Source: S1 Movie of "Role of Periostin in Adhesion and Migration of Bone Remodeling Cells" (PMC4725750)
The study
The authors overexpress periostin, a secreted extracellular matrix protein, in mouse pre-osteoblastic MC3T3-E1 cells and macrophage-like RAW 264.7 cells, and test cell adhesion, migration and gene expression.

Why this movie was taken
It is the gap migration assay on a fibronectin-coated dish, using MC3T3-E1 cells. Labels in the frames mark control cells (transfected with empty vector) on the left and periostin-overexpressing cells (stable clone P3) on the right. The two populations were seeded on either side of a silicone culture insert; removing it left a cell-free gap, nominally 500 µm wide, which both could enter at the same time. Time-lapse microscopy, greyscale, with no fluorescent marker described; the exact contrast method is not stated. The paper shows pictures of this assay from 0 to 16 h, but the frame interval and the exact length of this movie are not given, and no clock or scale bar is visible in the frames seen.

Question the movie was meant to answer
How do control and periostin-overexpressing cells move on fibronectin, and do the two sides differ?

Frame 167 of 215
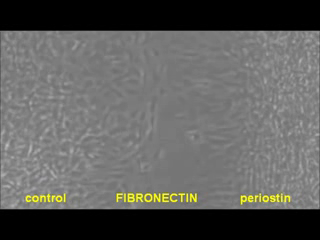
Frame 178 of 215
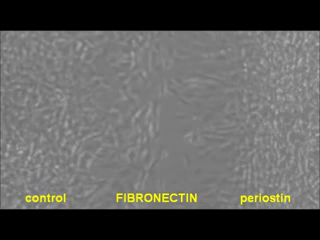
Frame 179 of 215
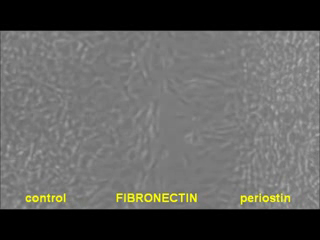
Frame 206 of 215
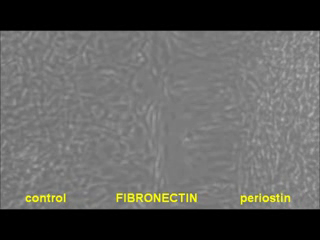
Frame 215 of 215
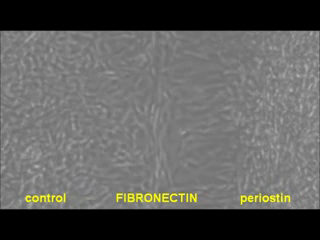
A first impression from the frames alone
The two populations form a straight, orthogonally aligned boundary instead of interdigitating. Seen: control leaders gather into a slender, almost continuous seam along the line of contact, while P3 cells stay in rows across the gap, so cell axes turn by about 90 degrees over roughly one cell width. From first contact near frame 178 to the end, I see no clear group of one population entering the other, and the upper line holds its place. Established: contact inhibition of locomotion, heterotypic repulsion, tension at borders and nematic domain walls can each stop mixing. Two lines derived from the same parent might be expected to interlock or co-align. Inference: the seam may be a self-organised boundary caused by differences in adhesion, matrix or cell shape. The background measures migration but mentions no boundary. Thin unlabelled cells could still be crossing unseen.

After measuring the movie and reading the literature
Rim cells already aligned before two sheets meet
On fibronectin, control bone cells end up lying along the meeting line while periostin-overproducing cells point across it, but part of this pattern was there before the sheets touched and it then spread as the gap closed; the unlabelled movie cannot show whether the two kinds of cell mix or what causes the line.

Does the meeting line between control and periostin-overproducing (P3) bone cells on fibronectin act as a boundary? The tests that would answer this, labelled cells and same-against-same gaps, do not exist in these movies, so neither mixing nor cause can be judged. What can be measured is cell orientation.

At the end the geometry is real, though ragged. In 9 of 13 row blocks, rim texture runs along the line more strongly than a like search finds in bulk control cells, and in 8 of those 9 the P3 cells a short way to the right run across the gap. At mid height the axis turns by 80-90 degrees within about 16-24 pixels. The top block lacks the seam, and its position jumps between blocks.

The timing is mixed. At frames 110 and 125, with about 70-97 pixels of empty gap still ahead, 4 of 13 blocks were already aligned, and 5 of 13 at frame 150 (visible). P3 cells also pointed across the gap before contact. So contact did not create the whole pattern. Yet the count rose to 7 of 13 at frame 190 and 9 of 13 at 215, and alignment was stronger after closure than before in 10 of 13 blocks (p=0.013, with neighbouring blocks not independent). The lowest five blocks gained most, mainly once the gap was below 20 pixels. That goes against simple carry-over. In addition, most mid and low blocks were not visibly closed until about frames 205-210, so the stated window is largely one of approach.

The other movies give limited help. Collagen closes with an oblique, patchy mismatch, so the right-angle seam repeats in 0 of 1 testable movies. Untreated plastic never closes, but shows that rims can align with no partner: P3 strongly, control for part of the time.

My best account, at about 60%, is that two unlike free edges meet and their orientations tighten as the space runs out. Generic closure of any two such sheets (20%) and a border built by unlike cells (15%) remain; the two cannot be separated here. Epha4 is raised in P3, only a lead. Identical epithelial sheets also fail to mix, so a clean line is weak evidence for two identities. The nearest paper I opened, with EphB2 and ephrinB1 cells in the same type of assay, had labels and a homotypic control.

The source draws abutting fronts in Fig 3a and reports migration; I found no passage on orientation or mixing. What is left as new is small: right-angle axes at one meeting line, partly there beforehand.

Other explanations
1. Proximity- or contact-built border between unlike cells (repulsion, adhesion or tension; the first reader's inference): about 15%. For: the late rise above; Epha4 listed up in P3, log fold change 1.54, only a lead. Against: alignment in 4-5 of 13 blocks long before contact; much of the lower rise occurs at gap 8-20 px, before visible contact, though thin processes could already touch; no retreat seen; not the same on collagen.
2. Generic closure: ordinary contact inhibition and crowding between any two MC3T3-E1 sheets would tighten rim cells the same way: about 20%, and it overlaps the best explanation. Homotypic MDCK sheets also do not mix (PMC9276766). The paper has no same-against-same gap, so rivals 1 and 2 cannot be separated.
3. Nematic domain wall: a description of the end geometry, not a separate cause here; about 3%.
4. Artefact of compression, debris or selection of the best window: about 2% for the final pattern, since 9 of 13 blocks beat a bulk null searched in a like way. A debris clump near x 180-190, rows 130-145 may delay closure locally.

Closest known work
NEAREST: PMC5550979 (opened): Ibidi two-well insert on fibronectin, labelled EphB2 and ephrinB1 HEK293 cells; the border sharpens over 3-4 h after contact, with an EphB2/EphB2 gap as control. Same: assay, coating, two engineered lines, a line that sharpens around meeting. Differs: labelled, controlled, border sharpness rather than cell axes. LEFT AS NEW: only the right-angle cell axes at the line, and their partial presence before contact, in one unlabelled field.
PMC9276766 (opened): colliding epithelial sheets, including identical ones, do not mix. Differs: epithelia, no orientation claim used.
PMC10019763 (opened): perpendicular layers of myoblasts at defects. Differs: stacked layers, one cell type.
PMC6589087 (opened, only a methods passage returned): labelled 500 um gap confrontation; abstract says heterotypic contact inhibition can drive sorting.
PMC8478414 (abstract only): fibroblasts align radially at a confining edge without a second population.

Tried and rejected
Corrected on re-check: my first reading said the seam is weakest wherever contact is earliest and is carried over unchanged. Block-by-block tracking does not bear out either part in full: two upper blocks were aligned both before and near closure, and alignment increases on closure in 10 of 13 blocks. The first draft's 'reverse of fibronectin' on untreated plastic was also too strong: control rims align there too for part of the movie (frames 125-165). Single strong values such as -0.87 at frame 125 came from faint windows and are no longer relied on. Looked for retreat after contact: none. Looked for the right-angle seam on collagen: oblique only. Texture kymographs show convergence but not mixing. Automated edges are unreliable for faint P3 cells and the top rows; gaps are therefore approximate. The a check null is pooled over frames and searched in bulk control, which need not match texture at a rim.

